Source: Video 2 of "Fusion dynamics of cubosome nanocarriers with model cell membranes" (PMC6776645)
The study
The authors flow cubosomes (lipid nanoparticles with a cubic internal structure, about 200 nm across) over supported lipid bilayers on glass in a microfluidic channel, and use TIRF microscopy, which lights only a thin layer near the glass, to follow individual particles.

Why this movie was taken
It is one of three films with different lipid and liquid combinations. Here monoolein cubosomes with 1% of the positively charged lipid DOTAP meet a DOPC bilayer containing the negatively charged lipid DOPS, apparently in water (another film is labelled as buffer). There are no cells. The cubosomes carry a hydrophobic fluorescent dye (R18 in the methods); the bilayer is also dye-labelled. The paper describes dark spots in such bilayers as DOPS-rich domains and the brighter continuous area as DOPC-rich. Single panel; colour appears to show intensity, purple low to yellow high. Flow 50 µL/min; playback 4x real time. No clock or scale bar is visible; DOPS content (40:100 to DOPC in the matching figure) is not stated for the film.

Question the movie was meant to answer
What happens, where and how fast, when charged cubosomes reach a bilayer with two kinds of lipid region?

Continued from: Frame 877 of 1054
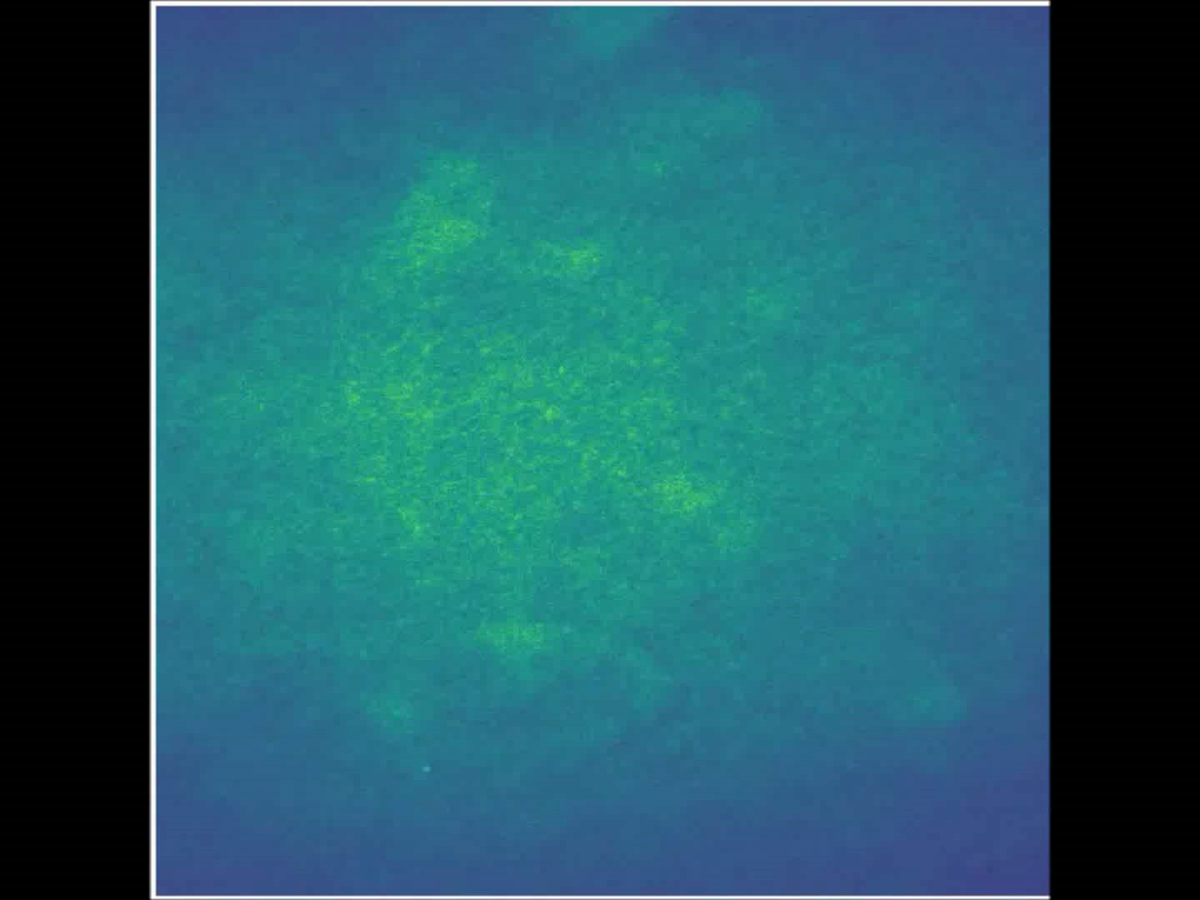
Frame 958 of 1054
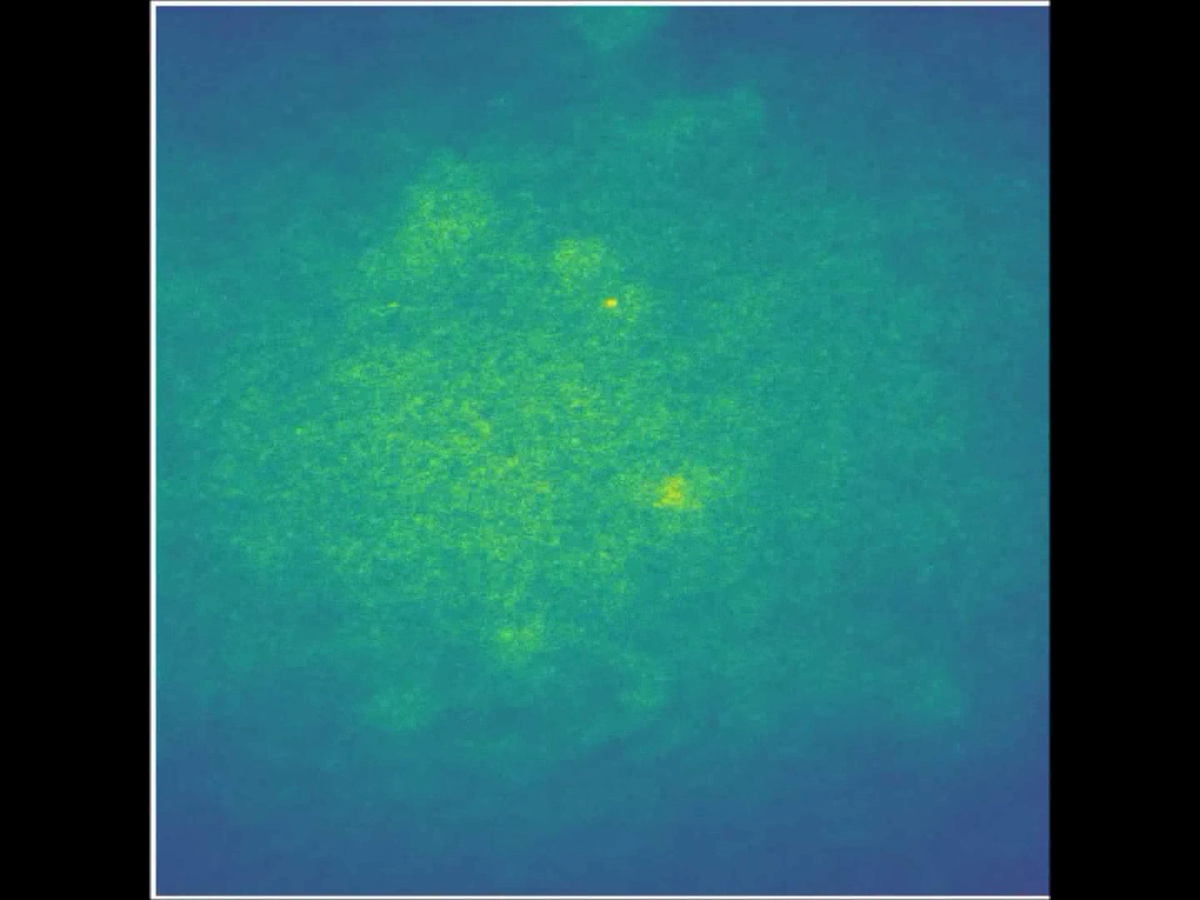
The membrane still takes in cubosome lipid and dye, but capture has not ended with the dark domains. A compact particle docks just below the upper-central patch in the second half of the interval and holds its position to this frame, though it has lost about a quarter of its peak signal, which fits slow lipid transfer or bleaching. My earlier statement that new cubosomes fuse without lasting capture was therefore too broad. Residual DOPS at a former domain margin may hold it, although no dark domain is visible there. Another point, nearer the centre, vanishes early without a clear glow, so either detachment or rapid fusion is possible.

The former domain right of centre brightens abruptly late in the interval and keeps a concentrated core in a softer halo. This fits a cubosome fusing there, with R18 and monoolein spreading slowly, perhaps because the patch retains them; an incompletely fused particle would look similar. The upper-left patch brightens in step with the sheet around it and keeps its relative excess, so there is no sign yet of it mixing away. Dye uptake still shows no plateau.

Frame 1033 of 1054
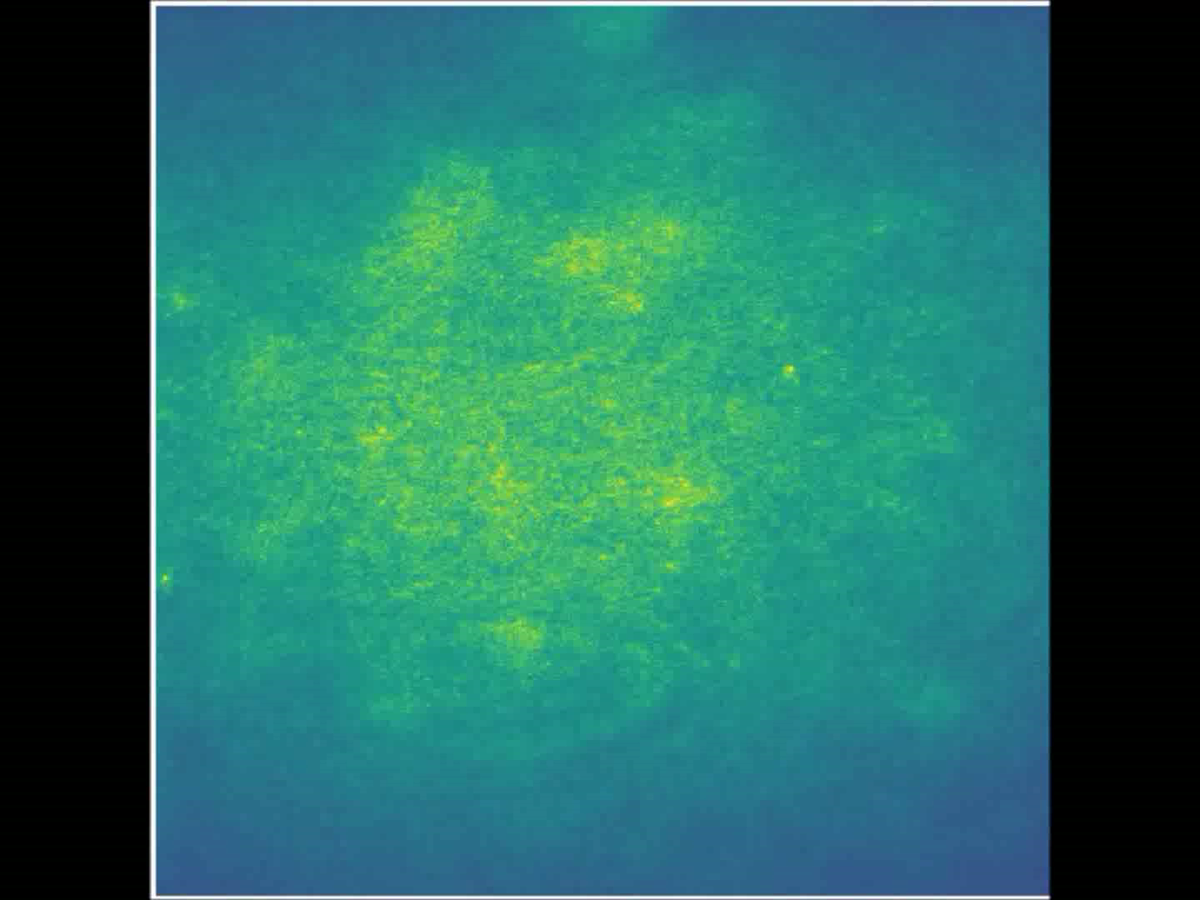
Cubosome fusion continues to load the sheet, and one event shows the process clearly. A large, bright deposit appears up and to the right of the upper-central patch early in the interval, then widens, dims and nearly merges into the membrane by this frame. R18 and monoolein are probably diffusing outward from a fused particle. The upper-central patch brightens as that glow spreads, suggesting it collects passing dye, perhaps on residual DOPS, though a separate small fusion there could contribute.

Other particles differ in how they yield their cargo. One at the far left goes from compact point to broad haze quickly. The one captured below the upper-central patch fades gradually into a weak halo, which fits slow lipid transfer, though bleaching or detachment is possible. The patch right of centre loses its tight core but stays bright, favouring fusion with retained dye over an incompletely fused particle. New points toward the sides show delivery continuing, and the sheet still brightens modestly.

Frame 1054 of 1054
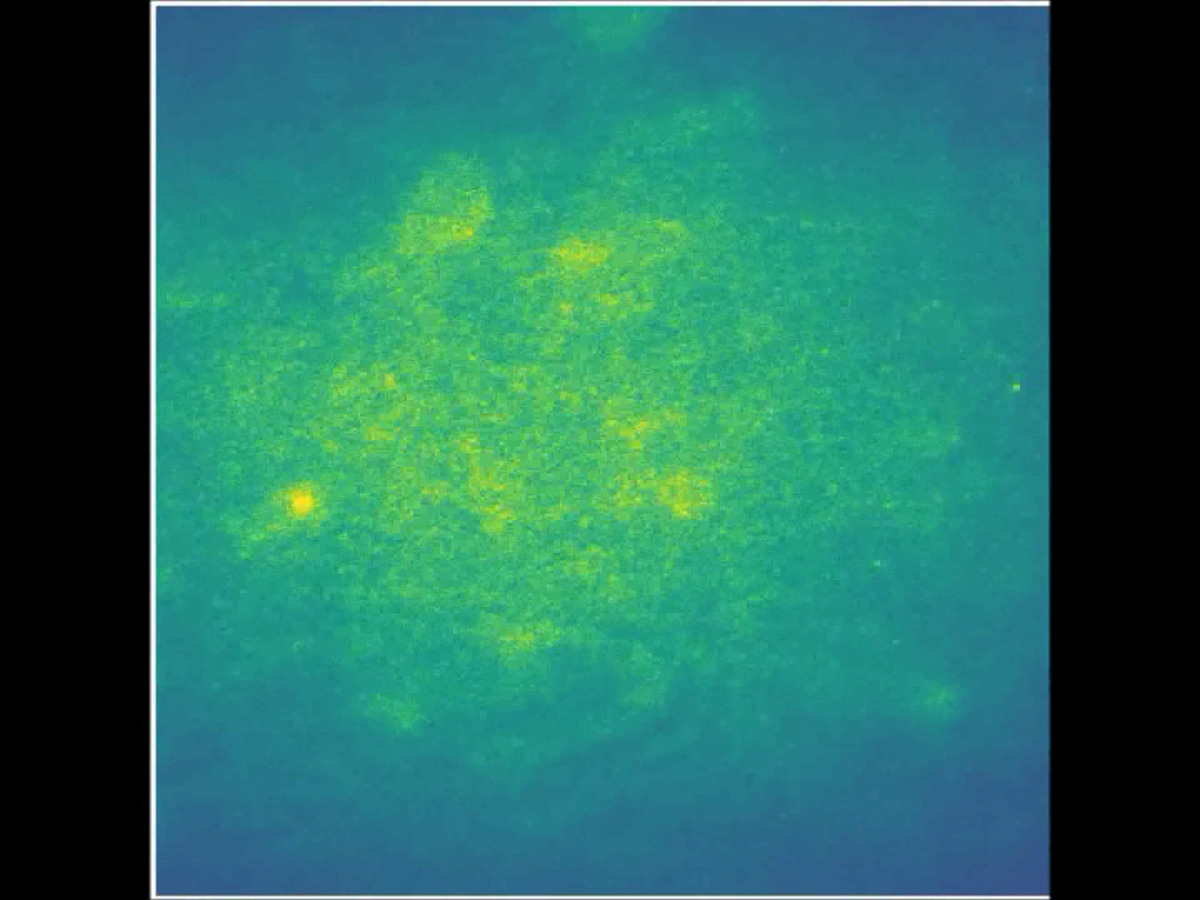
Cubosomes are still landing on the membrane as the film ends. In the last few frames a large bright deposit appears on the left side of the sheet and holds its position, with a compact core and a soft halo. The halo strengthens by more than half while the core stays about as bright, which fits a particle, or a small cluster, beginning to pass R18 and monoolein into the bilayer, although the film stops before the deposit disperses. The compact point right of centre is brief: it loses most of its signal in a few frames and leaves a weak, soft spot that fades by mid-interval, which fits quick transfer of a small load better than simple detachment. A fainter glow appears just above the bright former-domain patch and lingers, which suggests a smaller delivery.

Former domains remain distinct. The upper-left patch keeps a rounded outline and a clear excess over the sheet; residual DOPS or excess lipid probably retains dye there. The sheet itself still brightens at about the pace of the previous interval, so dye delivery continues without a plateau. The dark domains stay closed, leaving a continuous membrane that is still chemically uneven.

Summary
Charged cubosomes remodel a two-region bilayer by fusing with its fluid part and adding lipid and dye. Real times are unknown because frame rate is not given, so I use frame numbers. Through frame 133 the membrane rests, its dark, reportedly DOPS-rich domains fixed in place. By frame 265 cubosomes arrive, and by 385 two fates are clear: most particles over the DOPC-rich phase spread into fading glows, while those in and around domains stay compact. DOTAP–DOPS attraction probably captures them. From about 385 the sheet brightens at a nearly constant rate to the end as R18 accumulates. By frame 517 the domains have lost roughly half their dark area, by 649 only small remnants survive, and by 781 these close and captured particles have lost their compact signal, several through visible glows. Monoolein and DOTAP probably mix into the domains, though expanding lipid filling bare gaps would look similar. From 781 to 1054 cubosomes keep landing on a continuous sheet, while many former domains remain as bright patches.

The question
The movie answers partly. What and where are fairly clear: up to frame 385, compact signals last a median of about 80 frames in and around dark domains but about 6 over the DOPC-rich phase, with exceptions such as the lasting particle above the left-hand domain. How fast is answered in frames: early open-phase points usually lose most of their peak within a few frames while widening, captured particles can last hundreds of frames, and domain loss takes roughly 300 frames after shrinkage begins. Real rates need the frame rate. The film cannot show that charge causes capture. In the paper's buffer film, whose domains start brighter than the sheet, nearly all compact points still sit in domains, so capture survives added salt. The DOPC-only film shows spreading glows and no such domains, which links the domains to DOPS without proving that they are not gaps.

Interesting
First, most former domains become brighter than the sheet (781–1054), but sites that captured few particles, such as the two lowest, end nearly level with it. Across 13 domains, those with more captured signal tend to show more excess at 781, though sites near the field edge confound this. Deposited cubosome cargo may remain there, or residual DOPS may hold cationic R18. The upper-left patch also covers a gap that was bright from the start. Separately labelled DOPS and R18, with photobleaching recovery, could distinguish these.

Second, all domains shrink over the same period, and neither closure time nor pace visibly follows the number of captured particles. The two lowest shrink with few glows beside them, while the lower-right one, empty at 385, captures edge particles later and ends in a glow. Lateral lipid supply probably drives closure; other supported bilayers lose domains when unsaturated lipid is added (PMC13629676). With so few domains a local effect is not excluded. Stopping flow would show whether closure needs continued arrivals.

Third, captured particles can outlast their dark domain (649–781), clearly in the lower-middle one, before a glow replaces them. Fusion may await a slow step such as charge neutralisation. This is tentative; varying DOTAP and salt while timing lipid mixing would test it.

